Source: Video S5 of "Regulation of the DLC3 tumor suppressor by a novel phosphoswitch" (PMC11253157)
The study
DLC3 is a GTPase-activating protein that switches off Rho GTPases. The authors study a stretch of DLC3 rich in basic amino acids, and two serines in it (208 and 215) that can be phosphorylated, and test what they do for where the protein sits in cells.

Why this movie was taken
It is one of a set comparing GFP-DLC3 variants in dividing human MCF7 breast cancer cells. Here both serines are changed to alanine, so they cannot be phosphorylated. The caption says the protein also carries K725E, which removes GAP activity; the label in the frames gives only S208/215A. Expression was induced with doxycycline for 24 h before live spinning-disk imaging. Left: GFP-DLC3 mutant (green). Right: merge with SPY555-tubulin (red, microtubules) and SPY650-DNA (blue, DNA). The printed clock (hh:mm) runs from 00:00 to 02:30 over 31 frames, so about 5 min per frame. Scale bar 10 µm.

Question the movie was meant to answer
Where is this DLC3 mutant in a cell going through division, and does its distribution change over time?

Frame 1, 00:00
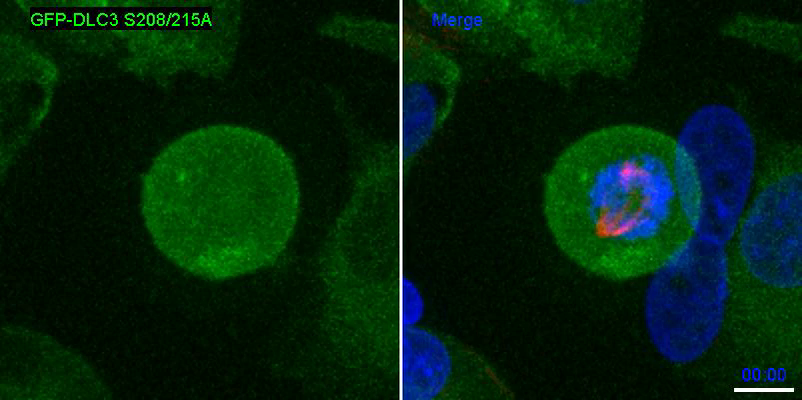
A dividing MCF7 cell must rebuild its cortex twice: RhoA-driven actomyosin first helps round it up, then forms the equatorial ring that splits it. RhoGAPs such as DLC3 turn Rho off, so where they sit determines where they can act. A basic stretch can hold a protein to negatively charged membrane lipids, and in other proteins phosphorylation within such a stretch weakens that hold. With serines 208 and 215 changed to alanine, this switch is blocked, so the mutant might stay on membrane throughout division. The K725E change given in the caption would let GFP report location without the added protein shutting Rho down.

The central cell is in prometaphase. It has rounded up, and its condensed chromosomes form a ring around a short spindle whose microtubules gather at two poles, with no tight metaphase plate yet. The mutant fills the cytoplasm and extends through the chromosome region, as expected once the nuclear envelope has broken down. Its edge is only slightly enriched, so membrane binding is at most partial here. One brighter patch lies against the cortex and a small spot sits in the cytoplasm, possibly clustered membranes or vesicles. Flat interphase neighbours express the protein at varying levels.

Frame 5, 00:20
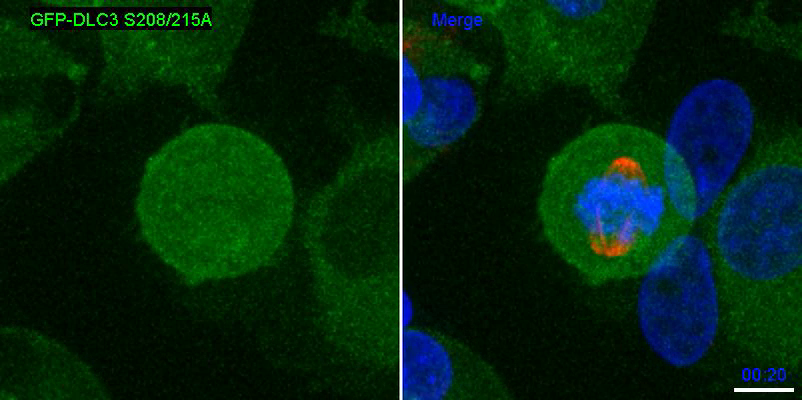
The cell is moving through late prometaphase, building a bipolar spindle and gathering its chromosomes between the poles. The chromosome ring has closed into a broad, ragged band across the spindle, and the microtubule-rich poles now stand clear on either side. They lie roughly 15 µm apart instead of about 10, although a tilted spindle swinging into the focal plane could account for part of that gain. Kinetochore-microtubule attachment and motors probably drive this congression, but the band is still too thick for a settled metaphase plate.

Over the same 20 minutes the DLC3 mutant becomes more even. The patch by the cortex persists at first, then fades along with the small cytoplasmic spots, so those pools probably dispersed or left the focal plane. The protein does not gather on the spindle poles, and its edge remains only faintly enriched. Blocking phosphorylation at these two serines therefore does not produce a strong membrane coat at this stage.

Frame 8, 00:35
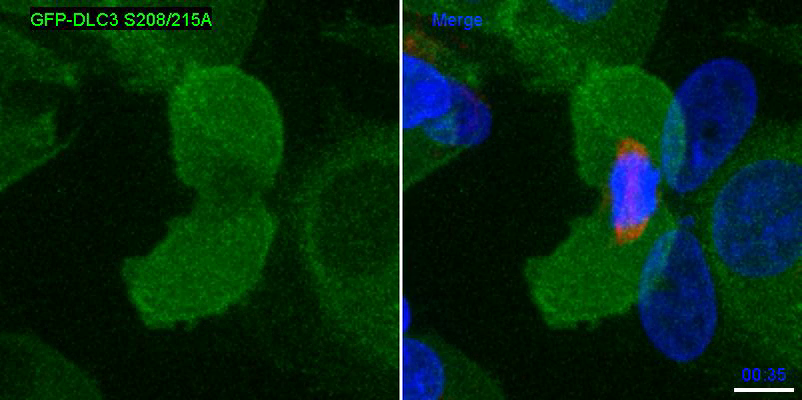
The cell is constricting while its chromosomes are only beginning to stretch apart, so furrowing starts before two separate sets can be seen. It is still round with a broad, ragged chromosome band at 00:25. A one-sided indentation appears by 00:30, and by 00:35 both flanks have closed in to a waist, while the lower lobe spreads with an irregular edge. RhoA-driven actomyosin contraction and falling CDK1 activity could explain the waist and spreading, but neither is labelled here.

Meanwhile the DNA narrows across the spindle and lengthens along it, from about 9 to 12 µm, so its leading edges come nearer the poles. Microtubules now form a central bundle between the two pole caps. This fits an anaphase just under way, with the sister sets unresolved because of lagging or entangled arms or overlap in depth; unsegregated DNA squeezed into the neck is less likely but not excluded. The spindle itself lengthens by only about 1 µm, to roughly 17 µm, so the poles contribute little separation.

The DLC3 mutant still fills both lobes, without a clear band at the furrow. Its weaker signal in the neck probably reflects chromosomes occupying that space. One cell cannot show whether the mutant affected this division.

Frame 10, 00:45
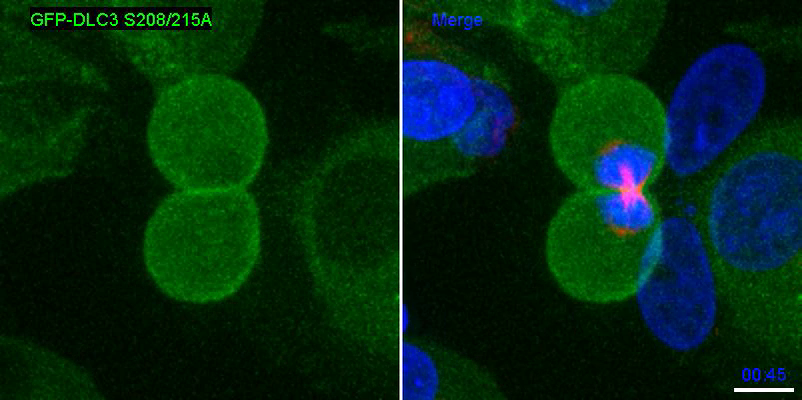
The cell is nearly finishing cytokinesis. By 00:40 the furrow has cut deepest from the side away from the off-centre spindle, and by 00:45 two smooth, round daughters meet along a flat interface. Their rounding suggests that cortical tension has returned, probably through actomyosin.

As the neck closes, the DNA is pinched into two lobes and spindle microtubules condense into a bright bundle between them, resembling a central spindle. This supports a delayed or overlapping anaphase, but the poles remain only about 16 µm apart and DNA still overlaps the bundle in the neck. Chromatin may therefore be trapped there.

The DLC3 mutant now reaches the forming midbody region. At 00:40 the bundle holds no more of it than the cytoplasm, but by 00:45 a bright line along the new interface crosses the bundle, as part of the contact rather than as a separate spot. Two apposed membranes would raise this signal. The mutant also begins to outline the daughters: the lower one's rim is about a quarter brighter than its cytoplasm, a little above the mitotic cell's. Rounding may sharpen it, but the mitotic cell was round too, so some added membrane binding is likely. Dephosphorylation of serines 208 and 215 cannot explain it, since both are alanine; other sites, membrane lipids or binding partners might.

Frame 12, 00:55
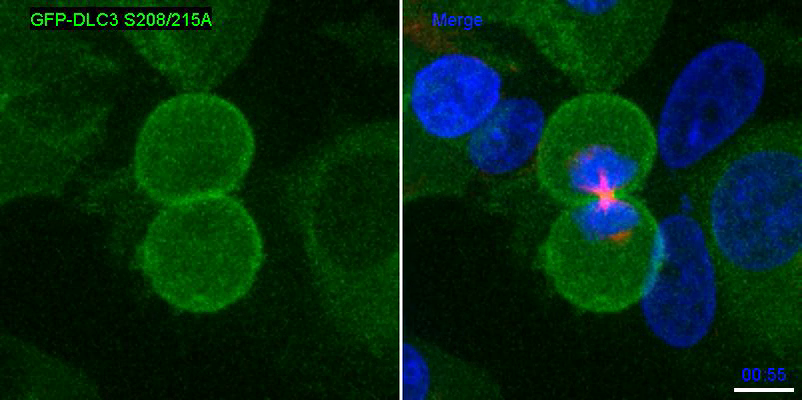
The cell is compacting its central spindle into a midbody-like bridge, the last link before abscission. The microtubule bundle has become a tight, bright knot where the membranes meet, with short tapering ends, while tubulin at both poles has dimmed. Microtubule crosslinkers normally drive this compaction in other cells. The DNA forms two broader, fainter lobes, consistent with early decondensation, which supports delayed segregation. Yet both lobes still hug the bridge, and the poles have not moved farther apart, so poleward separation remains poor. A weak DNA signal, about half that of the lobes, still links them through the knot; trapped chromatin is possible, as is overlap in depth.

The DLC3 mutant is now clearly enriched in the midbody region: the curved interface passes through the knot, where the signal peaks at about twice the cytoplasmic level. The rim is sharper too, a third or more above the cytoplasm on both daughters, although their shape has changed little since 00:45, so rounding alone does not explain it. Much protein remains cytoplasmic. Small bumps now roughen the lower daughter's edge, probably blebs or early protrusions as its cortex begins to remodel.

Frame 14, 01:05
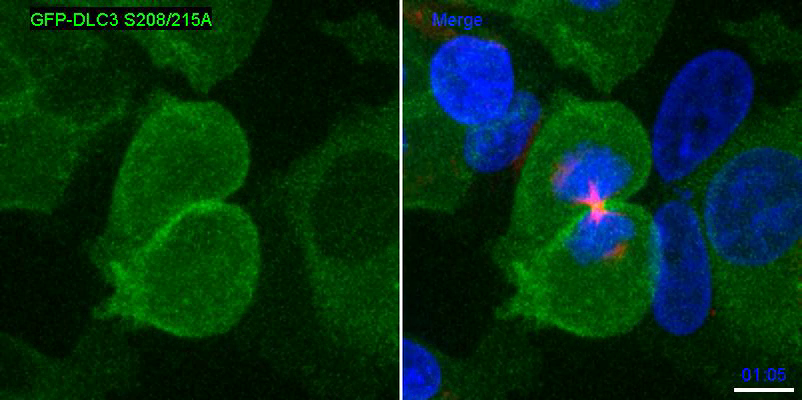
The daughters are leaving their rounded state and spreading again while the midbody-like bridge still joins them. Both flatten toward the side away from the off-centre bridge, where open space lies. By 01:00 they have lost their circular outlines and the lower daughter has pushed out ragged, finger-like protrusions beside the shared interface, which persist at 01:05 as the upper daughter broadens. Re-adhesion, relaxing cortical tension and Rac-driven actin growth probably power this, though none is labelled.

The DLC3 mutant stays enriched along the lengthening interface and is bright in the protrusions, whereas the upper daughter's free rim has softened. Part of the earlier rim therefore probably depended on rounding; two apposed membranes and folds could also brighten the remaining sites, so stronger binding there is not proven.

The DNA lobes are larger and more diffuse, consistent with continued decondensation. The bright microtubule knot persists, so abscission is not evident, and DNA still flanks it closely.

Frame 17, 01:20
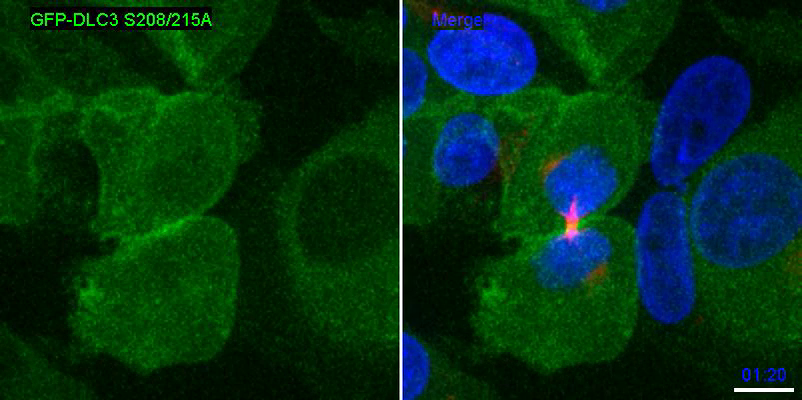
The daughters are rebuilding interphase shape and nuclei while their midbody bridge remains intact. The upper daughter pushes a rounded lobe over a neighbour's nucleus by 01:10. By 01:20 this has become a broad sheet meeting adjacent cells, and a thin ragged lamella appears on its opposite side. The lower daughter becomes angular and keeps a ruffled outer edge. Rac-driven actin and renewed adhesion probably power this, though neither is labelled.

The DNA masses become smoother and more oval, especially the upper one, suggesting nuclear reassembly. Tubulin foci remain beside them, probably at the centrosomes. The bridge narrows into a short rod. DNA signal in it has fallen to about a third of that in the nuclei, but not to the near-zero level of the gap on either side, so most chromatin has left while a thin thread may remain; overlap by the flanking nuclei could also account for it.

The DLC3 mutant still marks the daughters' interface, more thinly, and is brightest where the rod crosses it, keeping it in the midbody region. The lower daughter's rim has largely faded as it flattens, so that earlier rim was transient. Clear nuclear exclusion, as in the large neighbour, has not returned.

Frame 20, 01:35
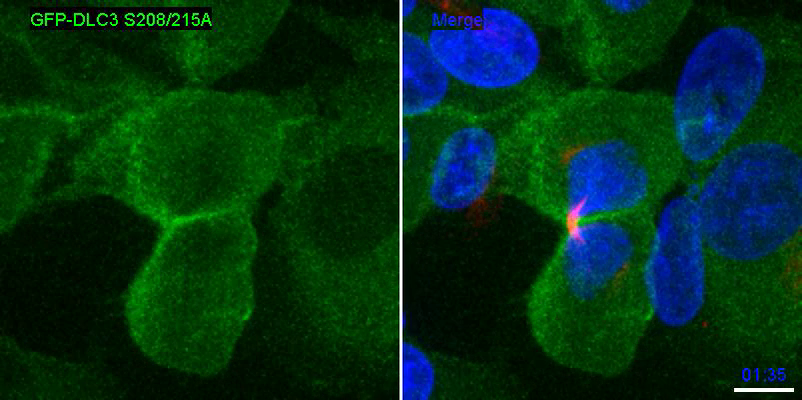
The daughters are now remodelling unequally while still joined by their bridge. The lower one withdraws its ruffled margin from the open gap: the fringe shrinks to a pointed tail by 01:30 and is gone by 01:35, leaving a smooth, narrower cell. Local Rho-driven contraction or loss of adhesion could do this, though neither is labelled. The upper daughter instead spreads thin sheets toward neighbours on both sides of a thicker body.

This retraction leaves the midbody at the gap-side end of the contact. Its microtubule rod bends into an arc, probably under uneven pull, without breaking, so abscission is still not evident.

The DLC3 mutant sharpens again at the daughters' interface and along the lower daughter's retracted edge. It is brightest at the midbody end of the contact, by about a third, although several cell edges meet there and add to the signal. The rim is therefore reversible and seems to follow cell shape, with a steeper edge perhaps contributing optically. A darker area over the upper nucleus suggests that nuclear exclusion is beginning to return, consistent with a resealing envelope.

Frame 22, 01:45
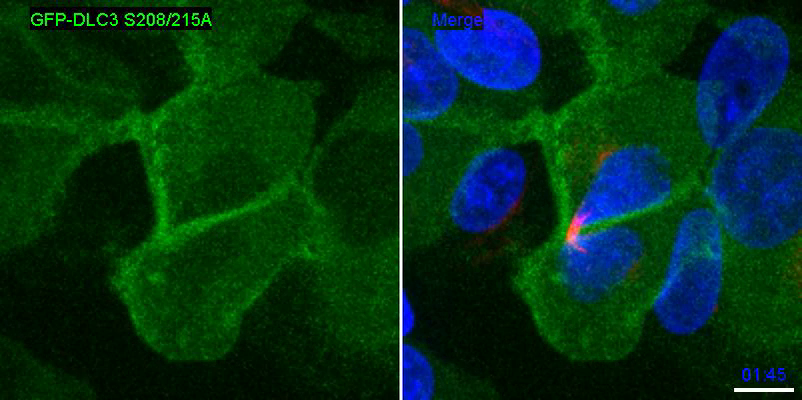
The daughters are tightening into an epithelial-like arrangement, extending their shared contact while still joined by the bridge. That contact lengthens from about 15 to 23 µm, mostly after 01:40, as the lower daughter spreads toward the neighbours opposite the open gap. Cadherin adhesion and Rac-driven actin could drive this, though neither is labelled. The upper daughter meanwhile loses its thin sheet on the gap side, leaving a taut, inward-curving edge held between the midbody and a neighbour contact, as expected under contractile tension. A small ruffled bulge forms on the lower daughter just beside the midbody.

The DLC3 mutant follows the lengthening contact and marks the taut edge, while the lower daughter's smooth rim fades again as it spreads. This again fits localisation that tracks contacts and cell shape. Its exclusion from the upper nucleus is clearer, supporting envelope resealing.

The microtubule rod remains unbroken, and the upper nucleus tapers toward it, perhaps pulled by the bridge or by chromatin still tethered there.

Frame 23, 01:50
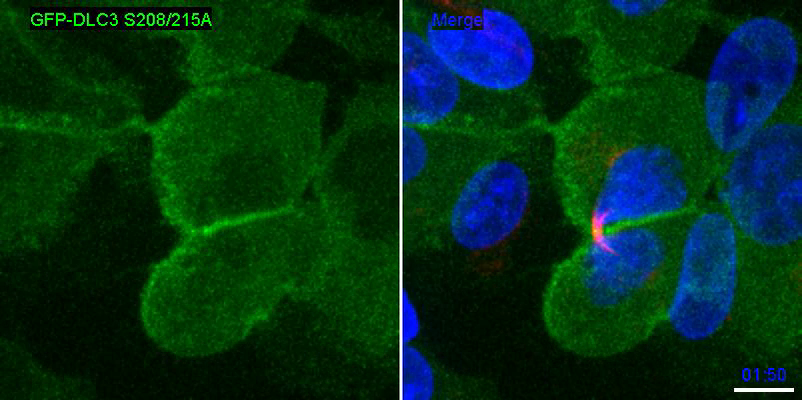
The daughters pull back into compact, rounded shapes while still joined by the bridge, so the contact extension noted at 01:45 was not sustained. The lower daughter loses its ruffled bulge beside the midbody and its broad, angular base, becoming a smooth lobe. The upper daughter's inward-curving edge now bows outward into the gap. A renewed rise in cortical contractility or loss of adhesion could produce this, though neither is labelled.

The midbody moves about 4 µm inward, into a cleft between the two bulging cells. Its microtubule rod bows into a C whose ends splay toward each nucleus, yet it stays continuous, so abscission is still not evident.

The DLC3 mutant narrows to a thin line along the contact, whose distinct part is now about 17 µm long, shortened from roughly 23 µm, and which is brightest within 2 µm of the midbody. A steeper interface could sharpen it without new recruitment. A faint rim also returns on the rounded lower daughter, again tracking cell shape, while most of the protein remains cytoplasmic.

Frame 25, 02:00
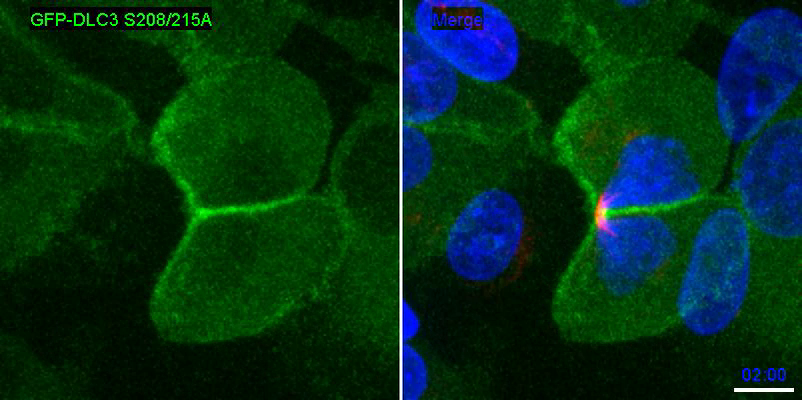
The daughters are pulling taut around their still-unbroken bridge and pressing together along a longer contact, while the upper one loosens its hold on neighbours. By 01:55 the lower daughter broadens and straightens its gap-side edge, and the upper daughter's bulge is drawn inward. By 02:00 the upper daughter is nearly round, its point of attachment to the gap-side neighbour is almost gone, and a cleft has widened on its opposite side. Cortical tension and weakened adhesion to neighbours probably drive this, though neither is labelled.

The midbody now sits where the two gap-side edges meet the contact, with its microtubule ends splayed toward both nuclei, so abscission is still not evident.

The DLC3 mutant brightens along the contact, which regains about 23 µm, and along both gap-side edges. Its strongest signal lies at the midbody end, about 1.5 times the rest of the contact. The junction of several edges could produce part of that peak. The gap-side edges face open space, so apposed membranes between cells cannot account for all the enrichment; steeper edges or greater membrane binding could. The cytoplasmic pool remains large.

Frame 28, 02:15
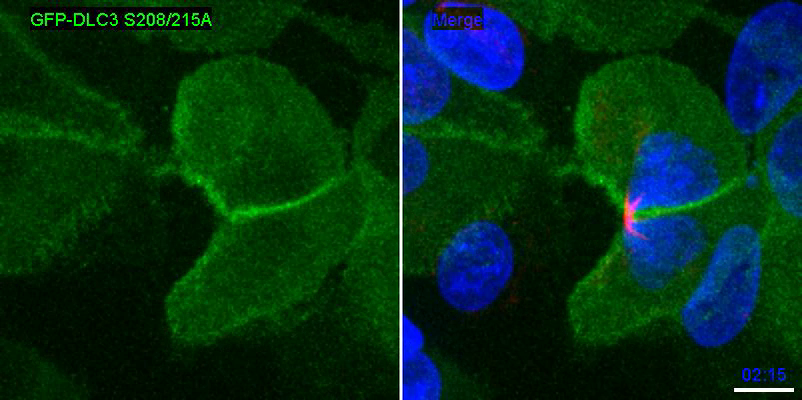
The daughters are being pulled away from the open gap while the midbody bridge still holds, and the upper one has begun to reach out again. Its gap-side edge withdraws by 02:10, completing the loss of attachment noted at 02:00. By 02:15 a thin, irregular protrusion extends toward that neighbour from beside the midbody. The lower daughter narrows and its gap-side edge bends inward. Contractility and stronger anchorage to neighbours opposite the gap probably pull both cells, with local actin growth driving the protrusion; neither is labelled.

The midbody moves about 5 µm inward with the daughters. Its microtubule ends remain splayed toward both nuclei, without a visible break, so abscission is still not evident.

The DLC3 mutant stays along the daughters' contact, which is now more curved but of similar length, and brightens the ruffled edge and protrusion. It fades from the lower daughter's smooth gap-side edge, so that enrichment was again temporary. Contact and ruffles remain its most persistent sites, although folded membrane could contribute.

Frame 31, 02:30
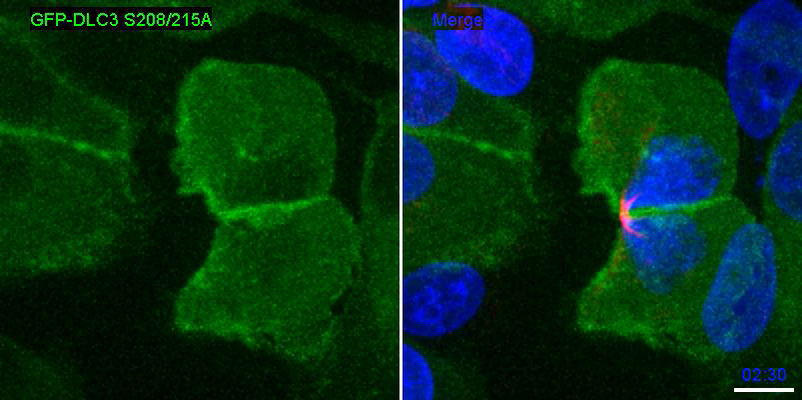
The daughters end the movie still joined, having let go of the neighbours opposite the gap, so the strong anchorage there suggested at 02:15 did not last. By 02:20 a cleft splits the far end of the daughters' contact from those neighbours, and it then widens along the upper daughter. The thin protrusion collapses into a ruffle that shrinks by 02:25. The lower daughter briefly has a smooth, DLC3-marked rim, then spreads with a ragged edge. Shifting contractility and Rac-driven ruffling probably alternate here, though neither is labelled.

The splayed microtubule rod remains unbroken, so abscission is not seen about 95 minutes after the bridge compacted.

The DLC3 mutant stays on the now straighter contact, still peaking beside the midbody, and also sharpens between two interphase neighbours, so contact enrichment is not specific to division. A spot near the upper nucleus becomes a short streak, possibly endosomal membrane. Overall, the mutant is mostly cytoplasmic in mitosis, then accumulates along the daughters' contact, including the midbody region, and transiently at free edges. This cell alone cannot assign that to the serines.

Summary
A dividing cell uses Rho-driven actomyosin to round, furrow and split, then rebuilds adhesions. DLC3 can limit Rho where it binds. At 00:00 the cell is in prometaphase; by 00:20 its chromosomes form a ragged band on a bipolar spindle. It constricts from 00:30, while the DNA only stretches toward the poles, and by 00:45 two round daughters flank a microtubule bundle with DNA pinched into two lobes. The bundle compacts into a midbody-like bridge by 00:55. From about 01:05 the daughters spread unequally and their nuclei enlarge; an exclusion zone returns over the upper nucleus by 01:35–01:45. They then alternately spread and contract, but the microtubule bridge stays unbroken to 02:30. The DLC3 mutant is mostly cytoplasmic in mitosis, then from 00:45 marks the daughters' interface, including the midbody region, where it is often brightest; its free-edge signal comes and goes. Contractility and actin-driven ruffling probably drive the shape changes, but neither is labelled.

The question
The mutant's distribution does change. It is largely cytoplasmic with a faint rim in prometaphase and congression (00:00–00:20), and shows no clear furrow band at 00:35. From 00:45 it lines the interface and crosses the microtubule bundle, reaching about twice the cytoplasmic level at the midbody by 00:55, when the rim of both daughters is also strongest. It then persists on the contact, peaking near the midbody in many frames, most strongly at 02:00. A cytoplasmic pool always remains. So the unphosphorylatable protein can reach the midbody region, as a line along the contact rather than a separate spot. Apposed membranes, meeting edges and steep edges brighten it, and no membrane marker corrects for this. In the companion movies, GAP-dead DLC3 with intact serines forms a midbody spot and then a contact line, the form lacking the basic stretch has no rim on its rounded daughters, and the S208/215D form keeps no lasting midbody signal. This fits the basic stretch and unphosphorylated serines favouring membrane binding, but each movie shows one cell, and this one cannot test GAP activity.

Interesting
1. The cell furrows before two chromosome sets can be seen apart, on a spindle that barely elongates (00:30–00:45). DNA lengthening and a central microtubule bundle suggest that anaphase had begun, so lagging or entangled chromosomes are more likely than exit without segregation; I am moderately sure of the order, not the cause. Finer 3D imaging with kinetochore and cyclin B1 reporters, in uninduced cells and at lower light and dye doses, would test it.

2. The bridge persists about 95 minutes after compaction, and a weak DNA signal in it never falls to the level of the gap beside it. Trapped chromatin is known to delay abscission in human cells (PMC4855533), so a thin chromatin bridge is possible. Yet the three companion movies with tubulin dye also keep their rods to the end without such DNA signal, so slow abscission or dye stabilisation may suffice. Persistence is clear; chromatin is uncertain. LAP2β or BAF imaging, bridge cutting and longer movies would help.

3. Two elongated neighbouring nuclei, in cells with little visible GFP, touch at a narrow junction at 00:00. They part, and by 00:30 a small DNA bud appears at one tip, then separates into specks that persist. They may be sisters after faulty segregation, suggesting defects independent of the mutant. Confidence is low; lineage tracing and micronucleus counts against GFP level would test this.

